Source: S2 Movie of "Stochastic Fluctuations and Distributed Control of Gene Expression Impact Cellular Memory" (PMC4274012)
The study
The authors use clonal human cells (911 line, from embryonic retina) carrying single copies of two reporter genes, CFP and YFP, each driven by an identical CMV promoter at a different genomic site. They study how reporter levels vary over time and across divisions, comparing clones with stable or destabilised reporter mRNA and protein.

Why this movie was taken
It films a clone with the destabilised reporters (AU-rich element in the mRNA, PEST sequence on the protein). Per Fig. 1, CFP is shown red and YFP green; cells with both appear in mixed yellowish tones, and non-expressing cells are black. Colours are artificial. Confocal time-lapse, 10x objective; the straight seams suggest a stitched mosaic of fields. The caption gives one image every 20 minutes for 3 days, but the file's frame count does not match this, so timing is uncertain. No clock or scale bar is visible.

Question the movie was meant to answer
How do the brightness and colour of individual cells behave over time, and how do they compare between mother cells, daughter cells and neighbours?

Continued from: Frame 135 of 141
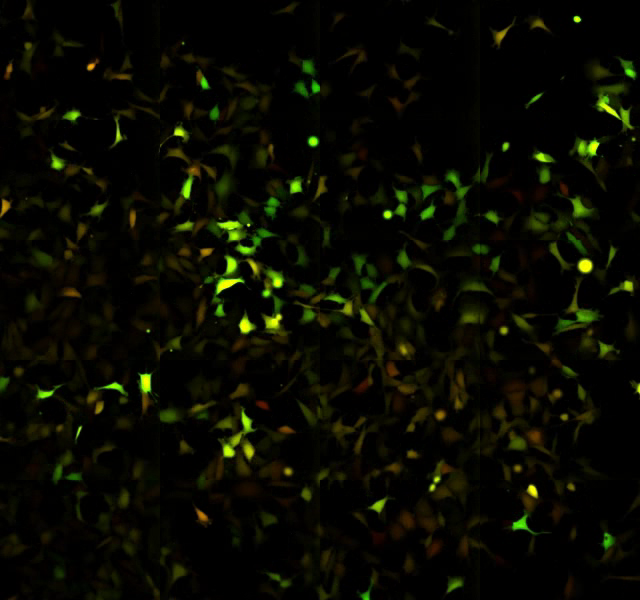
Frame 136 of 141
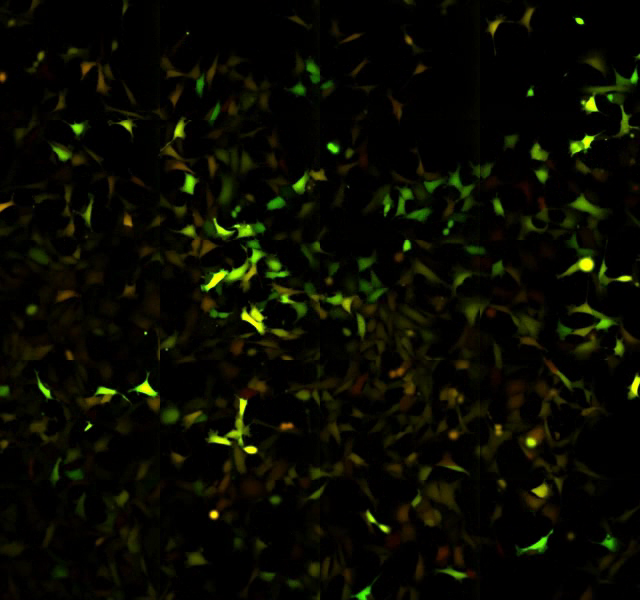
Cells continue through mitosis with their reporter balance intact, and this holds for both kinds of lean. The round YFP-dominant cell above the upper-central cluster is now a touching, YFP-dominant doublet. Below the cluster, a CFP-leaning spread cell becomes two CFP-leaning lobes within a step, although YFP-rich cells lie nearby. Another CFP-leaning spindle, toward the bottom, rounds up and brightens, as expected when its contents are concentrated. The compact YFP-rich bodies in the cluster are gone, and dimmer spread YFP-dominant cells in their area are probably their daughters.

The extra cell that was bright in both reporters apparently stays bright, now spread against one of the two strong neighbours and without compact bodies beside it. This favours real high expression over concentration or overlap. The other strong neighbour also stays spread and bright.

The round cell near the right edge is still unsplit, so arrest or death remains the likelier reading.

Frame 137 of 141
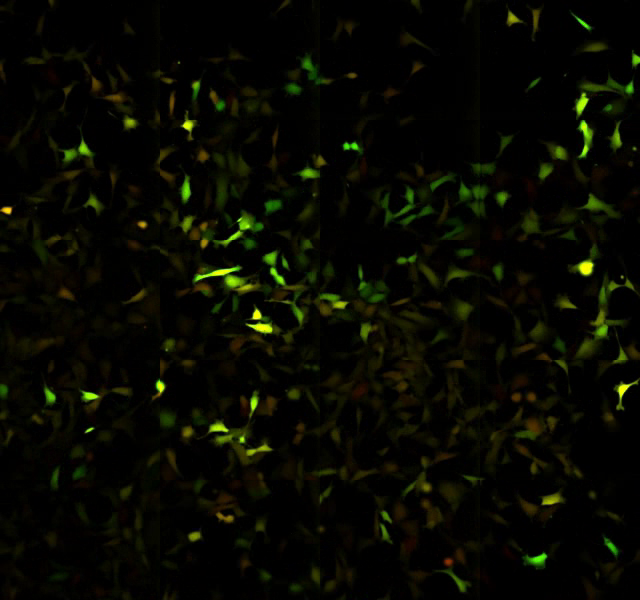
Fresh daughters are separating with the mother's reporter balance intact, while other cells enter mitosis. The YFP-dominant doublet above the upper-central cluster pulls into two matched lobes still joined at a narrow waist, as expected late in cytokinesis. Below the cluster, the CFP-leaning doublet dims and loosens, and the CFP-leaning cell that had rounded toward the bottom becomes a dimmer, two-part body, probably new daughters. Both keep their lean, so fading reflects respreading and shared contents more than a change at one locus.

Near the bottom right, a strongly CFP-dominant cell now appears compact and brighter, probably a dim spread cell rounding up. Its CFP excess persists when concentrated, showing that rounding does not itself create a balanced look.

The extra bright cell moves clear of its strong neighbour and both stay bright, largely excluding overlap. The other strong neighbour stretches thin without dimming greatly. The round cell near the right edge remains unsplit.

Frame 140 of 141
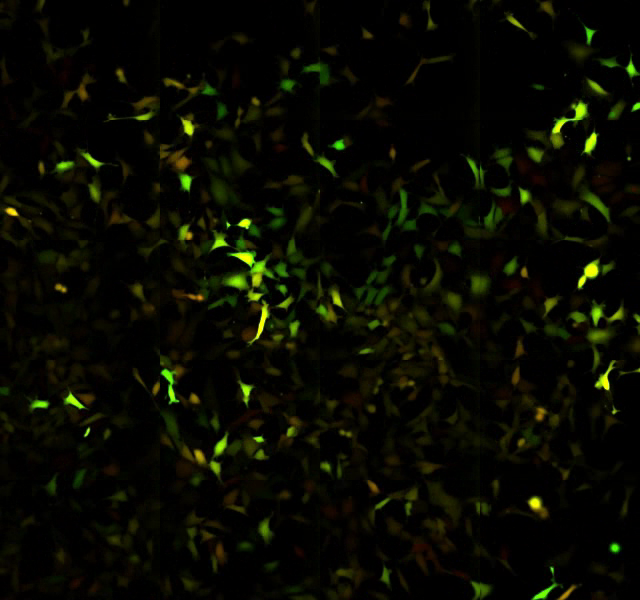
Cells keep cycling with their reporter balance largely intact, whichever reporter leads. At the left, a CFP-leaning spread cell becomes two touching CFP-leaning lobes in one step. At the lower left, a compact YFP-rich cell becomes a two-part YFP-dominant body, probably touching daughters. Near the bottom right, a YFP-rich spindle rounds and stays YFP-dominant, while a bright cell rounds that was already strong in both reporters and balanced while spread, so its balance is real rather than a product of saturation. Two cells near the centre and toward the right round and are gone one step later, so rounding can be brief.

The arrested-looking cell near the right edge is replaced by a form with protrusions, then by a round body with an attached lobe. This weakens my reading of arrest or death, though a neighbour could contribute.

The thin strong cell broadens and stays bright. The extra bright cell and its neighbour touch, then only one bright spindle is distinct: overlap, movement or dimming could explain that. One image is repeated, leaving two real steps, too few to separate inherited reporter from new synthesis.

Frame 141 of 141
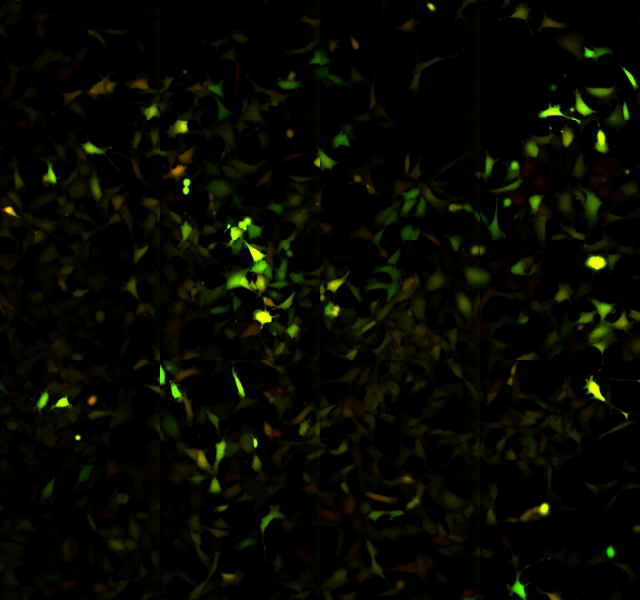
The clone ends the movie still cycling and still heterogeneous. In the upper-central cluster, a spread YFP-rich cell becomes two touching, matched lobes in one step with YFP still dominant. Nearby cells become compact, probably in mitosis. Among the YFP-rich cells toward the upper right, two small round ones stay YFP-dominant. The CFP-leaning doublet at the left is no longer distinct, probably because its daughters respread and dimmed.

At the lower left, the two-part YFP-dominant body separates into two YFP-dominant cells, as expected of sisters. Nearby, a thin YFP-rich spindle draws into one small round body. It is small for a mitotic cell, so it may be dying.

Of the strong cells, one stays spread and bright; the bright spindle rounds up, so its present brightness partly reflects concentration. The missing neighbour has not reappeared. The large cell near the right edge is compact again without its side lobe, leaving delayed mitosis or death unresolved.

Overall, relatives often share a balance for a while yet neighbours differ, fitting slowly changing, partly heritable states at each locus.

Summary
In this 911 clone, two identical CMV promoters at different sites drive CFP and YFP. Because the AU-rich element and PEST sequence destabilise the products, signal follows recent expression. Timing is uncertain, so I use frame numbers. Every sixth frame repeats, leaving 118 distinct images, or about 37 minutes each if the movie spans three days. One family divides around frames 22, 46–47 and 70–74, about 20 images apart. That is roughly 12 hours at this rate; 20-minute images would make it under 7, implausibly fast.

Detectable cells rise from about 26 (frame 1) to 46 (frame 37), 94 (frame 55) and about 600 (frame 141). Division probably contributes most, with immigration and renewed expression possible. From frame 61, YFP-dominant cells yield matched YFP-dominant daughters, and YFP-rich relatives probably make up the upper-central cluster.

In frames 113–141, many mitoses show brief brightening on rounding, from concentration, then dimmer daughters that usually keep the mother's balance. A few cells stay spread and bright in both reporters, suggesting sustained synthesis.

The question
Partly answered. Individual cells change brightness briefly on rounding, at nearly constant total signal (frames 1–5), and more slowly while spread. In slow rises both reporters can gain about fourfold together, in two sisters at once (frames 28–37) or in one cell (77–92), so shared cell state drives much of the variation. The loci also act separately: one family lost two-thirds of its YFP but a quarter of its CFP (55–73). Daughters mostly start with the mother's balance (99, 113, 119, 124, 133), and divergence between tracked sisters is modest (37). Neighbours match only weakly: the balance correlates at about 0.14–0.21 one to two cell diameters apart, against 0.44–0.74 in the stable-reporter clone (S1 movie), where large patches keep one colour. Faster turnover thus probably shortens the visible memory. Display saturation, crowding and migration limit firm levels and lineages. The S1 legend lists the reporters in the opposite colour order; a swap would exchange the names YFP and CFP, not the matching.

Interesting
1. Relatives keep cell-cycle timing as well as reporter state. Followed sisters round one frame apart (46–47), and their four daughters divide within frames 70–74. A lower-left pair rounds in the same frame (27), and four upper-central cells of unseen kinship do so at 117. Cycle-length correlations reach second cousins in other mammalian lineages (PMC7018508). Moderate to high confidence for the followed family; a cell-cycle reporter with lineage tracking would test how general it is.

2. A few spread cells stay very bright in both reporters (117–136). One probably divides at 122–123 into two dimmer cells of matching balance. A shared cause, such as higher transcription capacity, larger genome content or slower degradation, could raise both. The brightness is clear, the cause a guess (low confidence). Nascent RNA imaging at both loci, DNA content and a proteasome or translation block would separate these.

3. A large cell near the right edge brightens about threefold in both reporters while spread (119–130), stays round for six distinct images (131–137), changes shape by frame 140, then is compact again. Most other cells divide within an image or two. Its round profile is about twice the usual area, so polyploidy with mitotic delay is one guess; failed division or dying are others. Frame gaps leave its final identity uncertain. A chromatin label and a caspase reporter would decide.

